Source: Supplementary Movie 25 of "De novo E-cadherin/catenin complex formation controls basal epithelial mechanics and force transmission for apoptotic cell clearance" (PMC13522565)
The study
The authors film living zebrafish embryos at blastula to gastrula stages to ask how the outer surface epithelium (enveloping layer) interacts with apoptotic cells beneath it, and what E-cadherin and its catenin partners do in this. Apoptosis is induced by expressing the pro-apoptotic protein Bax.

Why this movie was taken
It tests p120-catenin, which was depleted with a morpholino. Myosin II is reported by a GFP-tagged regulatory light chain (Tg(actb2:myl12.1-EGFP)). Apoptotic Bax+ cells carry a red membrane marker (Lyn-tdTomato) and are shown in grey; for this type of experiment they were transplanted from donor embryos. Three panels: left and middle show Myosin II in a purple-to-yellow intensity scale, right shows Bax+ cells. The left and middle panels are unlabelled; they may be two depths (apical and basal) of one field, but this is not certain. The movie opens with a title card. Confocal stacks were taken every 30-60 s; the clock, probably h:min:s, reads 01:22:53 at the end. Scale bar length not given.

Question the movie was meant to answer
Where is Myosin II in the epithelial cells over time when p120-catenin is reduced and apoptotic cells are present?

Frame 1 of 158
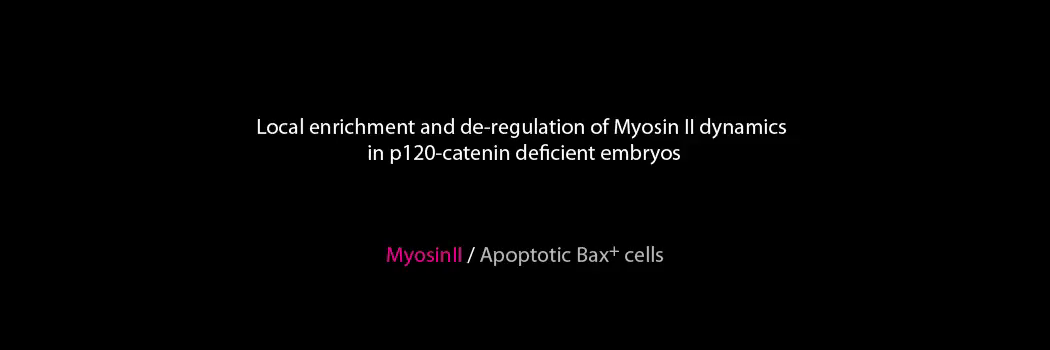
The zebrafish blastula is covered by the enveloping layer, a one-cell-thick sheet of flat epithelial cells held together by E-cadherin junctions, over loosely packed deep cells. In earlier work, this epithelium acted as a scavenger before professional phagocytes exist: its cells extended actin-driven protrusions from their basal side and engulfed dying cells beneath them. Myosin II, the motor that pulls on actin, normally tensions cell borders and the cell cortex, so its position shows where an epithelial cell can contract.

p120-catenin binds the cytoplasmic tail of E-cadherin just inside the membrane. In other systems it slows E-cadherin endocytosis and tunes Rho-family GTPases, often restraining RhoA and favouring Rac. Its depletion could therefore weaken adhesion, misplace contractility, or both. The experiment asks where tagged Myosin II light chain goes when p120-catenin is reduced and Bax-expressing apoptotic cells are present. Bax permeabilises mitochondria and triggers caspases, so these cells provide dying targets.

No tissue is visible yet, so the state of the epithelium, the apoptotic cells and Myosin II is unknown. The title card announces local enrichment and de-regulated Myosin II dynamics, but that is the authors' conclusion, still to be checked against the cells.

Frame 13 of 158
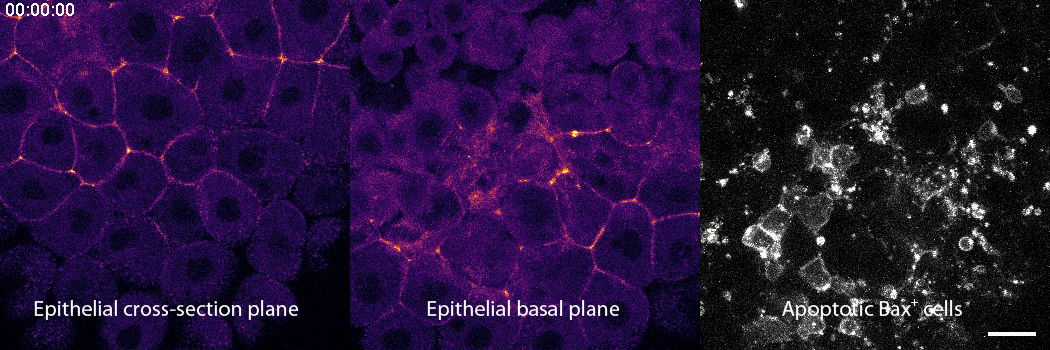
At the start of the time-lapse, the enveloping layer is still a continuous sheet despite p120-catenin knockdown. Its polygonal cells meet without obvious gaps wherever the plane cuts their borders; the rounded, separate profiles at one edge are probably domed apical surfaces, where the curved sheet leaves the plane. Myosin II lines the borders and concentrates where three cells meet, so junctions can still recruit the motor and probably bear tension.

Toward the basal side, Myosin II also forms an irregular mesh, roughly where Bax+ cells and their fragments cluster, so the epithelium may be contracting locally around its targets, though one time point cannot show cause. The short, intense strands nearby run into faint cell borders, so they are probably the feet of lateral junctions rather than a response to corpses. The deeper plane crosses lateral borders on one side and small, rounded deep cells on the other, so only the middle can be read as basal cortex.

Some Bax+ cells remain whole while others are already in small bodies, indicating asynchronous death. Uptake is not yet shown. The panel labels now confirm cross-section and basal planes.

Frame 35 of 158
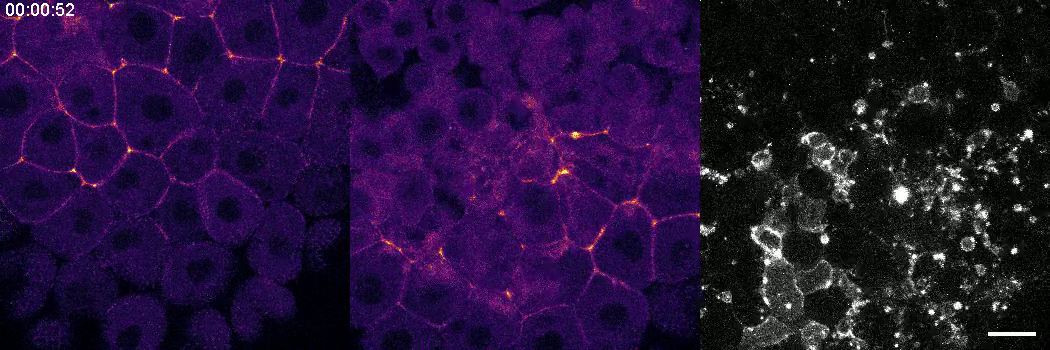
Basal Myosin II remodels within one 52-second step, while the junctional pool hardly changes. Borders and three-cell vertices keep their Myosin II and positions, so p120-catenin loss has not visibly destabilised junctional tension on this timescale. Toward the basal side, the central mesh, one of three sites the authors mark with arrowheads, becomes fainter and more dispersed. A diffuse patch strengthens near a cell vertex lower in the sheet, roughly where a large Bax+ cell now lies. Such turnover fits brief pulses of cortical contraction, perhaps through locally released RhoA activity, but two time points cannot establish pulsing, and a small focus shift could contribute.

The apoptotic population is mobile: whole Bax+ cells change outline and position, and a compact bright body appears near the strongest basal Myosin II strands. Those strands were already intense, so its arrival did not trigger them. It may simply have entered the plane; uptake remains unshown.

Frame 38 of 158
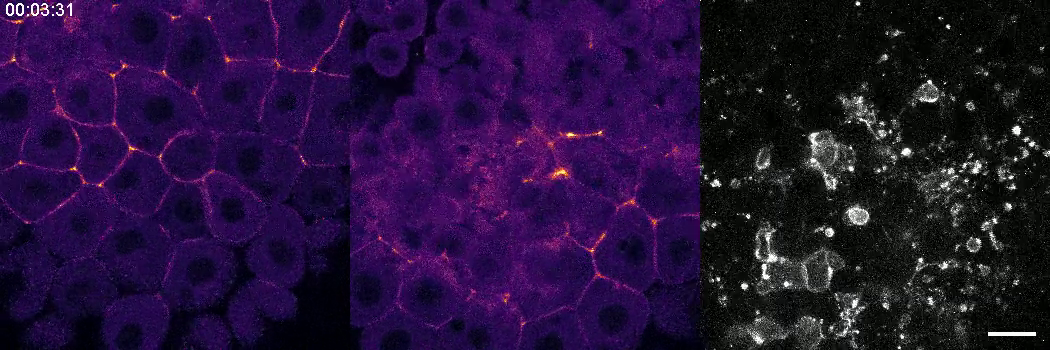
The p120-catenin-depleted epithelium keeps a steady Myosin II pool at its junctions while the basal mesh between them turns over. The two intense strands in the middle of the basal region persist through all four time points, about 2.5 minutes. From 01:45 a superficial vertex is visible almost directly over the hooked strand, and the straight one runs on into a cell border, so both are probably the basal part of lateral junctions rather than separate contractile bundles. The finer mesh around them keeps rearranging, and the diffuse patch at a neighbouring vertex fades within a minute, which fits rapid assembly and loss of cortical myosin, though shifts in depth may contribute. Superficial junctions fluctuate mildly, but the cell borders hold.

The compact bright body near the strands is gone by the next time point while they remain, as expected if they belong to junctions. Nearby, a small Bax+ body comes to look like a larger ring, through rounding or entry into the plane. Another briefly trails a thin membrane tether, perhaps from fragmentation or being moved. Large Bax+ cells still change shape and contacts; engulfment is not evident.

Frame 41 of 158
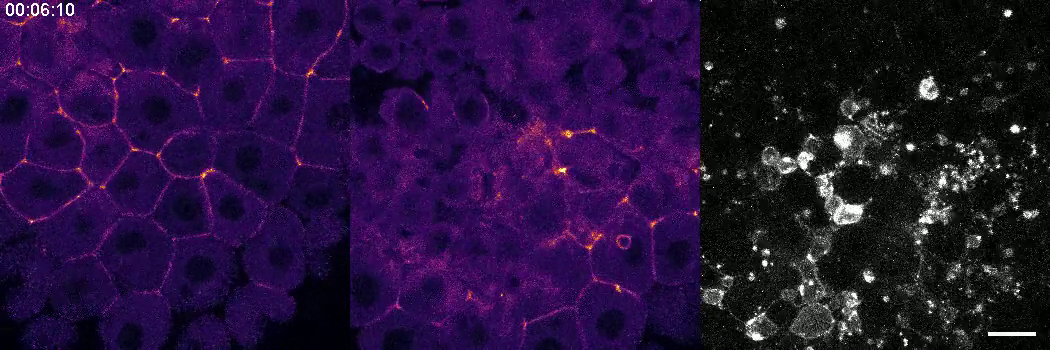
The epithelium concentrates Myosin II around what is probably a single apoptotic target. A small, closed Myosin II ring is absent at 04:24, present at 05:17 within the basal outline of one epithelial cell, and still there at 06:10. A small, round Bax+ body had been visible at this spot from the first minutes, and Bax+ membrane signal inside the ring is about four times the local background, so the motor probably assembled around a captured or engulfed corpse. In other phagocytes, actomyosin helps squeeze and close the cup. Complete uptake is unproven without depth, and the ring could be the fragment's own cortex if donor cells carry the reporter.

Mesh-like Myosin II returns beside this cell and strengthens near the two central junction feet. The superficial vertex over the hooked one brightens by 06:10 while its foot stays bright, which supports reading them as one junction. Other borders hold. Elsewhere, Bax+ cells gather into a contacting chain that curves around unlabelled cells, through movement or entry into the plane.

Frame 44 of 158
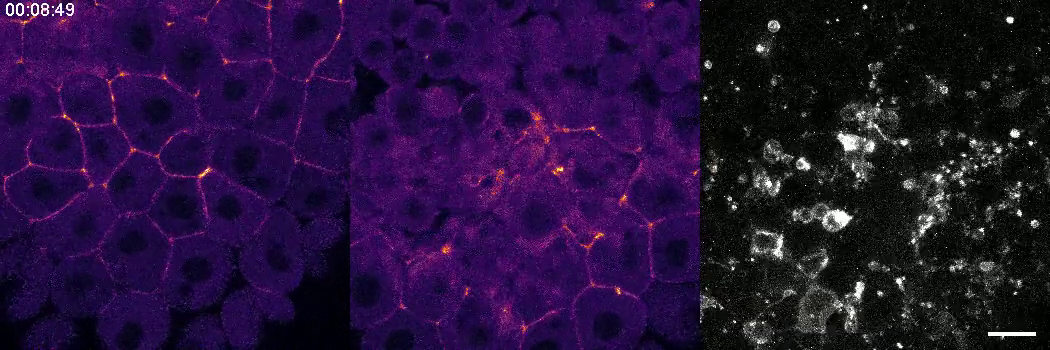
The basal cortex of the p120-catenin-depleted epithelium keeps switching sites of Myosin II assembly while its junctional network holds. The ring around the small Bax+ body is lost by 07:03, so it lasted about two minutes at most: a completed or abandoned cup would explain this, but so would movement out of the plane, and the fate of its contents is not shown.

The mesh beside the central vertex dims and then recovers, and a new focus with trailing strands assembles elsewhere at 07:56 and strengthens by 08:49. That focus lies near the edge of a Bax+ cell that changes from rounded to box-shaped, which fits local contraction against a target, although it could also be a cell vertex. A second curved mesh appears at 08:49 with no obvious Bax+ cell directly at its position, so contact in this plane does not account for every site. Locally misregulated RhoA activity could.

The Bax+ chain has broken up, while an elongated whole cell appears only at 07:56, showing how readily donor cells enter and leave the plane.

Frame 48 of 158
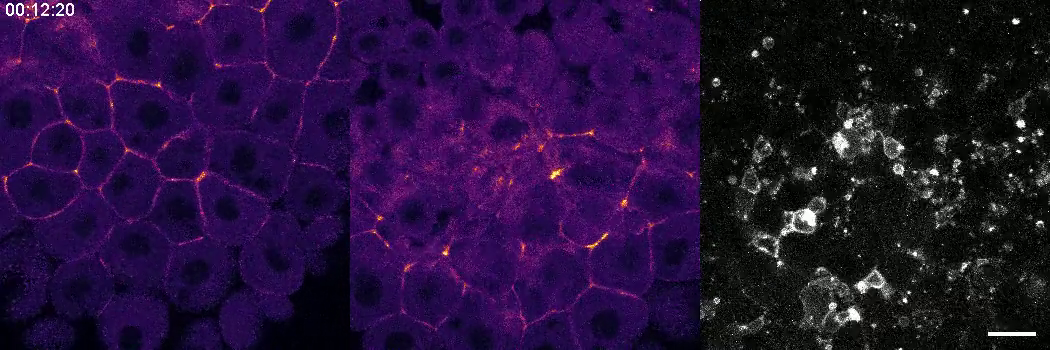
The p120-catenin-depleted epithelium redistributes its basal Myosin II while keeping its junctional network. The mesh attached to the inner end of the straight central border strengthens until about 10:34, then breaks into scattered puncta by 12:20. The straight border itself stays visible as one side of a cell outline, and the compact focus next to it, now lying almost exactly beneath the brightest superficial vertex, stays intense. The cortical mesh therefore turns over while the junctions beside it persist.

More continuous borders now enter the basal plane. The focus from 07:56 lies at a cell vertex, and the intense strand farther out joins a curved border, so both are probably lateral-junction Myosin II, and the focus's link to the box-shaped Bax+ cell weakens.

Among the apoptotic cells, a small Bax+ body sits at the end of a long, thin process at 10:34, with a large pale cell beside its other end. It then opens into a ring and is compact again by 12:20 as the process shortens. This fits a stretched, recoiling membrane tether; whether epithelial arms pulled or pushed it, as in earlier work, or the donor cell moved itself is unresolved.

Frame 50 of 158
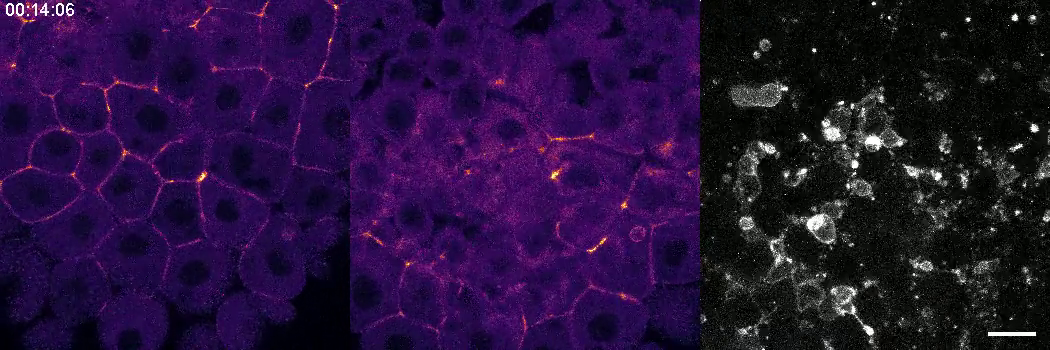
The p120-catenin-depleted epithelium lets its scattered basal Myosin II disperse while keeping its junctional pool. The puncta left by the central mesh thin at 13:13 and are mostly diffuse by 14:06, and a basal vertex at the edge of the region fades. The intense central focus, directly beneath the brightest superficial vertex, and the curved border stay strong, as does most of the superficial network, so the loss is confined to the cortical mesh; a small depth change may contribute.

A new Myosin II ring appears at 14:06 near a lateral border, close to where the ring at 05:17 formed and more faintly in the cross-section plane too, so it probably extends through some depth. It could be a cortex around an internalised body or a bleb, but no obvious Bax+ fragment fills it, so it is not evidence of uptake.

Bax+ cells keep deforming: one rounds up, its membrane marker concentrated in a cap at a narrow neck, then becomes teardrop-shaped. Another body stays joined to a nearly stationary bead by a thin tether, consistent with membrane being stretched by an attachment. Epithelial pushing or pulling is possible, but its protrusions are unlabelled.

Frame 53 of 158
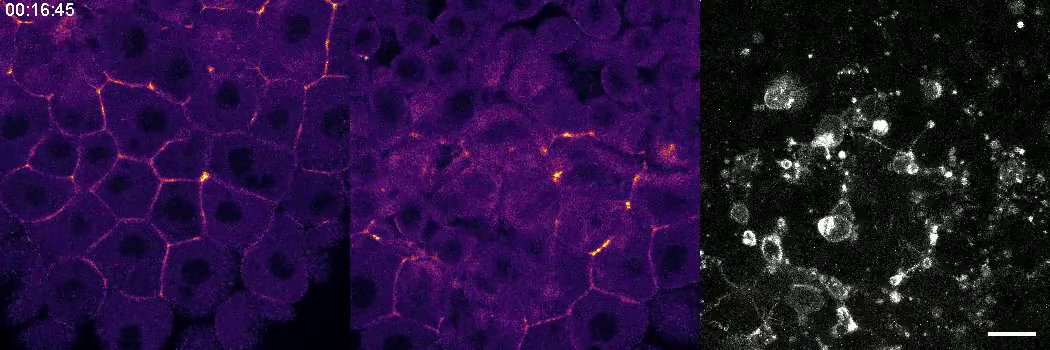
The basal cortex of the p120-catenin-depleted epithelium keeps making short-lived Myosin II assemblies beside persistent junctions. Short strands appear in the central mesh at 14:59, strengthen at 15:52 and are largely diffuse by 16:45, while the foot of the central vertex and the curved border stay intense. The ring near the lateral border is already gone at 14:59, so it was brief or left the plane. At 16:45 a diffuse patch near another lateral border brightens again close to granular Bax+ material. Both were present more faintly at 14:06, so a recurrent response is possible, but new contact is not shown. Most junctions hold; one superficial border fades, possibly with depth. Two dark, reporter-free bodies become discernible beside the nucleus of one superficial cell by 16:45; their contents are unknown.

The apoptotic cells become more tethered. A small Bax+ cell bears short forked processes at 15:52, then long, thin threads by 16:45, one ending in a bead. This fits membrane stretched between attachments as the cell is displaced, though donor protrusions are possible. The capped cell's pale lobe shifts around it without separating, suggesting blebbing or a second adhering body. Uptake is still not visible.

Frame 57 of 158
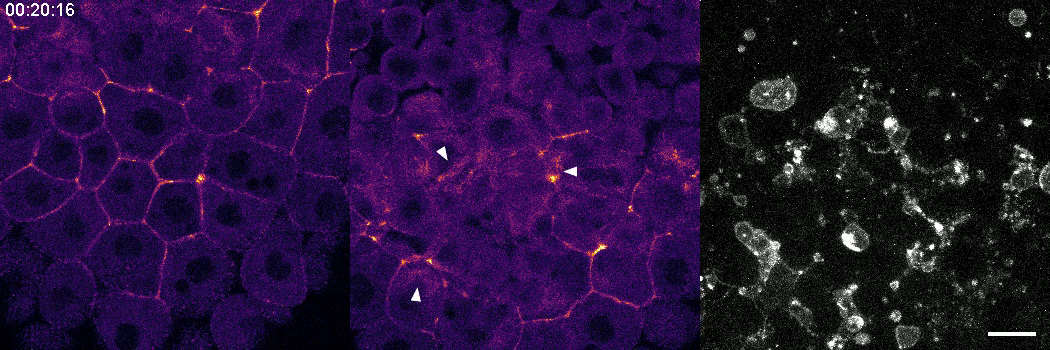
The p120-catenin-depleted epithelium renews its basal Myosin II at recurrent sites, now more clearly overlapping apoptotic material. The central mesh returns as scattered strands by 17:38, strengthens as curved strands by 19:24 and weakens at 20:16, staying over much the same Bax+ fragments. The foot of the central vertex gains a diffuse halo from 18:31, near the small tethered Bax+ cell. The patch by the lateral border also lasts several minutes before dimming, so it is slower than a one-step pulse. Repeated local RhoA activation could explain this, but the fragments do not visibly shrink or disappear in step with myosin. Most junctions still hold. By 20:16 the two reporter-free bodies beside one superficial nucleus are sharply round, so they are stable compartments, perhaps phagosomes or vacuoles.

The apoptotic cells are losing some connections: the capped cell's beaded tail breaks up, and the cell becomes oval as its cap shifts around it. This fits tether rupture and recoil, or the tail leaving the plane. A straight thread becomes curved and shorter, suggesting reduced tension, while an elongated cell joins a fragment cluster. Engulfment remains unshown.

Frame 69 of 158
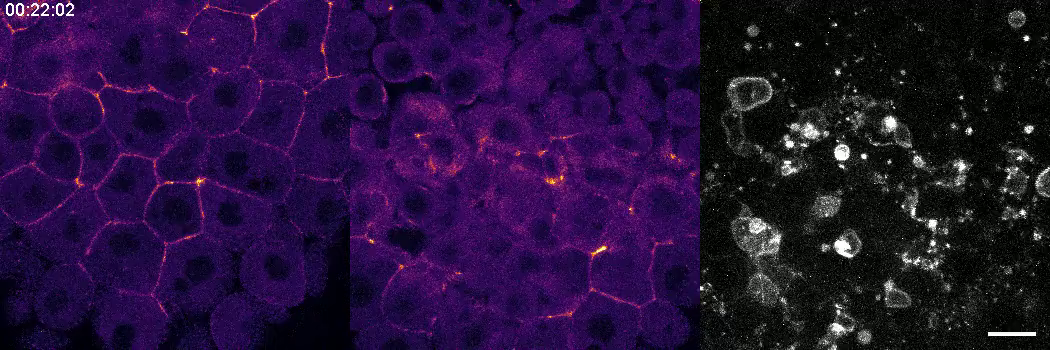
The p120-catenin-depleted epithelium builds Myosin II at several basal sites again while its superficial borders stay continuous. By 22:02 the foot of the central vertex has spread into a hooked cluster with short strands beside it, one roughly over a small Bax+ bead near a newly visible round, bright body. Central strands strengthen again over lasting fragments. By contrast, another vertex and its curved border lose most of their signal. Assembly is thus local, and could reflect contractile responses to targets or poorly restrained RhoA; cause remains unproven.

A nearby Bax+ group changes from a chain to one broad, rounded profile, roughly matching a dark void in the basal Myosin II layer. That cell probably carries little reporter, which weakens the alternative that the small Myosin II ring at 05:17 was a donor fragment's own cortex. The void could be the cell indenting the epithelium, or simply the plane crossing it; a closed phagosome is not demonstrated.

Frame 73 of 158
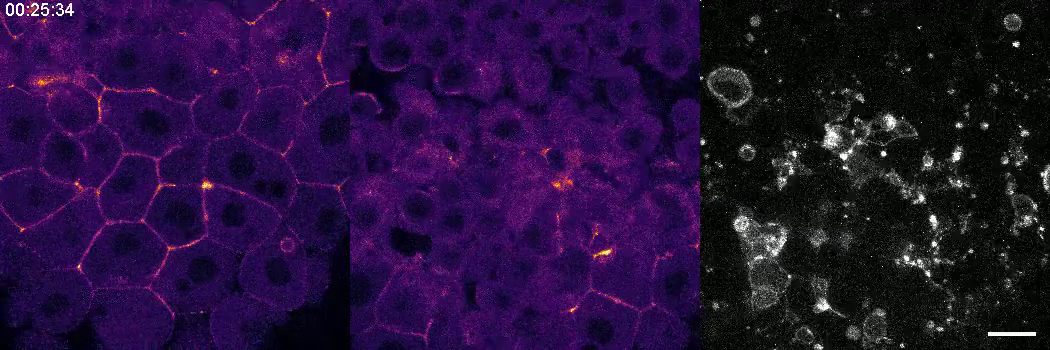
The p120-catenin-depleted epithelium holds Myosin II along the full height of its central junction, and the signal swaps between planes. At 23:48 the superficial part of the vertex is bright and its basal foot weak; by 24:41 this reverses, and the border running from the foot becomes visible basally. Myosin may shift along the lateral junction, or the vertex may move through the planes.

A small Myosin II ring appears at 23:48 within a superficial cell profile and lasts through 25:34, in the same part of the sheet as the rings at 05:17 and 14:06. No obvious Bax+ body fills it, so it could be a bleb or vacuole. Elsewhere, a diffuse superficial patch at 24:41 intensifies by 25:34 near a large Bax+ cell, just as that cell's tether to a small body disappears. Local contraction may contribute.

The capped Bax+ cell stays bright until 24:41, then vanishes without an evident myosin ring; leaving the plane is likelier than rapid digestion. Another round body joins a fragment cluster, but uptake remains unproven.

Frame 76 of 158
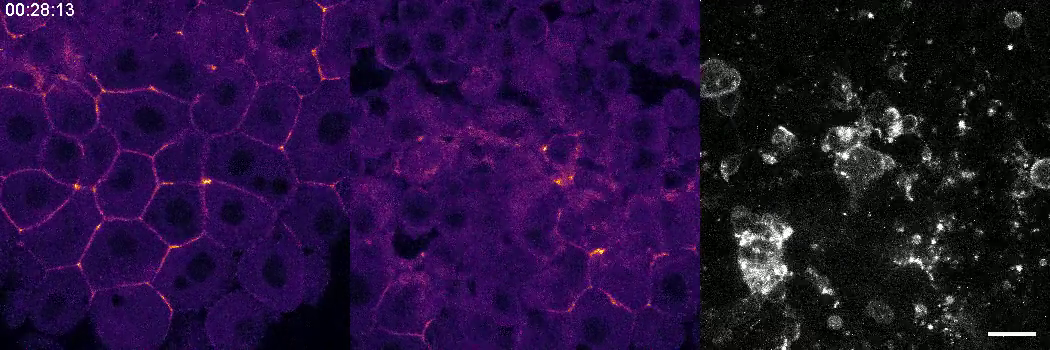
The p120-catenin-depleted epithelium keeps its junctional network, and much of its apparent Myosin II switching now looks like movement of borders between planes. At 27:20 the superficial central vertex is faint while its basal foot and several nearby borders sharpen together; by 28:13 both trends reverse. Such a coordinated swing suggests the sheet shifting in depth more than motor travelling along one junction, so I now favour that reading of the vertex's earlier reversal. The intense basal strand lower in the sheet also resolves as part of a border meeting a vertex, so it is probably junctional.

The patch near the large Bax+ cell behaves differently: it spreads and dims over about 2.5 minutes, consistent with a local contractile network disassembling. The small superficial ring is gone by 26:27.

Apoptotic membranes in the lower Bax+ group become brighter and more granular, with rounded bodies rearranging within it. Clustering and fragmentation could explain this; no Myosin II ring encloses the group, and uptake remains unproven.

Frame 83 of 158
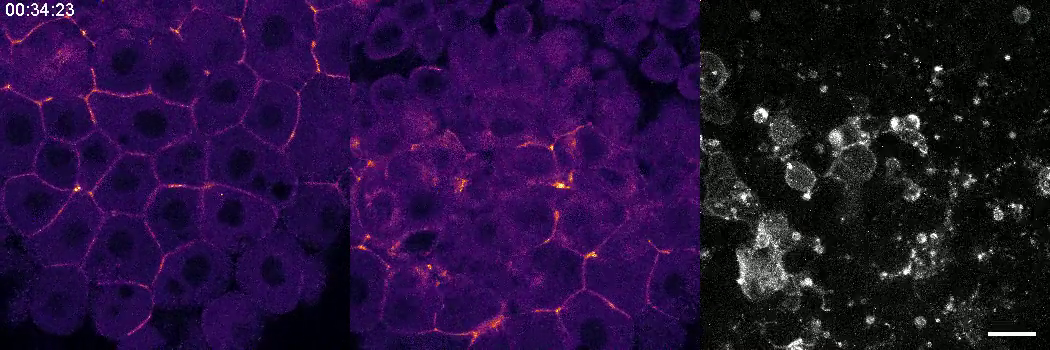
The p120-catenin-depleted epithelium uses Myosin II in two different ways here: beside an apoptotic body and to divide. From 30:51, short strands appear where scattered Bax+ membrane lies. By 32:37 a round, beaded Bax+ body occupies this spot, and the strands become a compact focus at its edge by 34:23. This fits contraction against a target, but the body stays whole and no ring closes around it.

The other assembly is a broad Myosin II band that appears basally at 31:44 and is bright by 32:37, with a new superficial border forming over it by 33:30–34:23 along the edge of a large cell whose nucleus had not been visible. This is probably cytokinesis, with the band as the furrow; enveloping-layer cells divide within the plane of the sheet in normal embryos (PMC3332010). Not every bright site is therefore a response to corpses. A focus farther out also brightens at 30:51 before Bax+ material is visible there, and may be a vertex. More lateral borders fill the basal plane as the central superficial vertex fades, suggesting a depth shift.

The large pale Bax+ cell repeatedly loses and regains a lobe on a narrow neck. Blebbing could cause this, as could epithelial tugging or movement through the plane; uptake remains unproven.

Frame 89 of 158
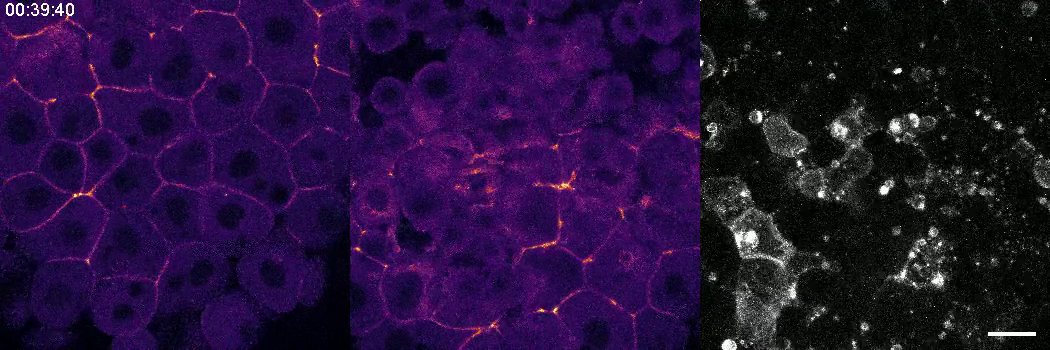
The p120-catenin-depleted epithelium reorganises its basal Myosin II beside the apoptotic cells without closing around them. The focus at the edge of the beaded Bax+ body lasts until 37:02, opens into strands at 37:55 and, by 39:40, becomes a broader set of roughly parallel strands. Meanwhile that body and a larger Bax+ cell, joined by a thread at 35:16, come into contact beneath this area. Local cortical contraction may help draw them together, but tether shortening or donor-cell motility could too.

The presumed cytokinetic band narrows to a thin, branched border. A dark nucleus is visible again in the cell on one side from about 35:16, with a small domed cell beyond it, so an epithelial cell probably completed division without p120-catenin depletion opening the sheet.

A Myosin II ring appears at 36:09, again in the part of the sheet where rings formed earlier, and is fading by 39:40 with no obvious Bax+ body inside, so a bleb or vacuole remains possible. Superficial borders hold.

The clustered Bax+ group resolves into large cells sharing a bright interface, so its single broad profile at 22:02 may have hidden a boundary. A bright body then lies within one cell's outline; internalisation by that cell and overlap are both possible.

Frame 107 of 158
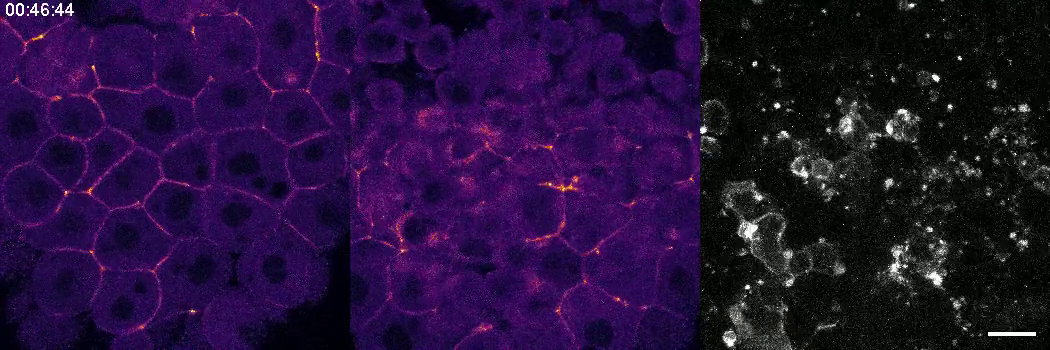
The p120-catenin-depleted epithelium again shifts its basal Myosin II from strands into broader cortical patches while its superficial borders stay continuous. The parallel strands thin by 41:26, a focus forms nearby at 44:05, and by 46:44 diffuse patches and curved strands spread near the upper Bax+ fragments. This fits repeated local assembly and disassembly, but the central vertex fades superficially while its basal foot stays bright, so depth still contributes.

Lower in the sheet, the myosin-poor void follows a large Bax+ cell, supporting my view that donor cells carry little reporter. By 46:44 a curved Myosin II strand lines one side, close to a bright Bax+ body: possibly contraction against the target, but not a closed ring. That cell narrows and loses its shared interface with its neighbour. The bright body now sits at its margin, making my suggested internalisation by that cell less likely.

The pale Bax+ cell rounds up by 44:05; two smaller bodies lie near its position at 46:44. Fragmentation or replacement in the plane could explain this.

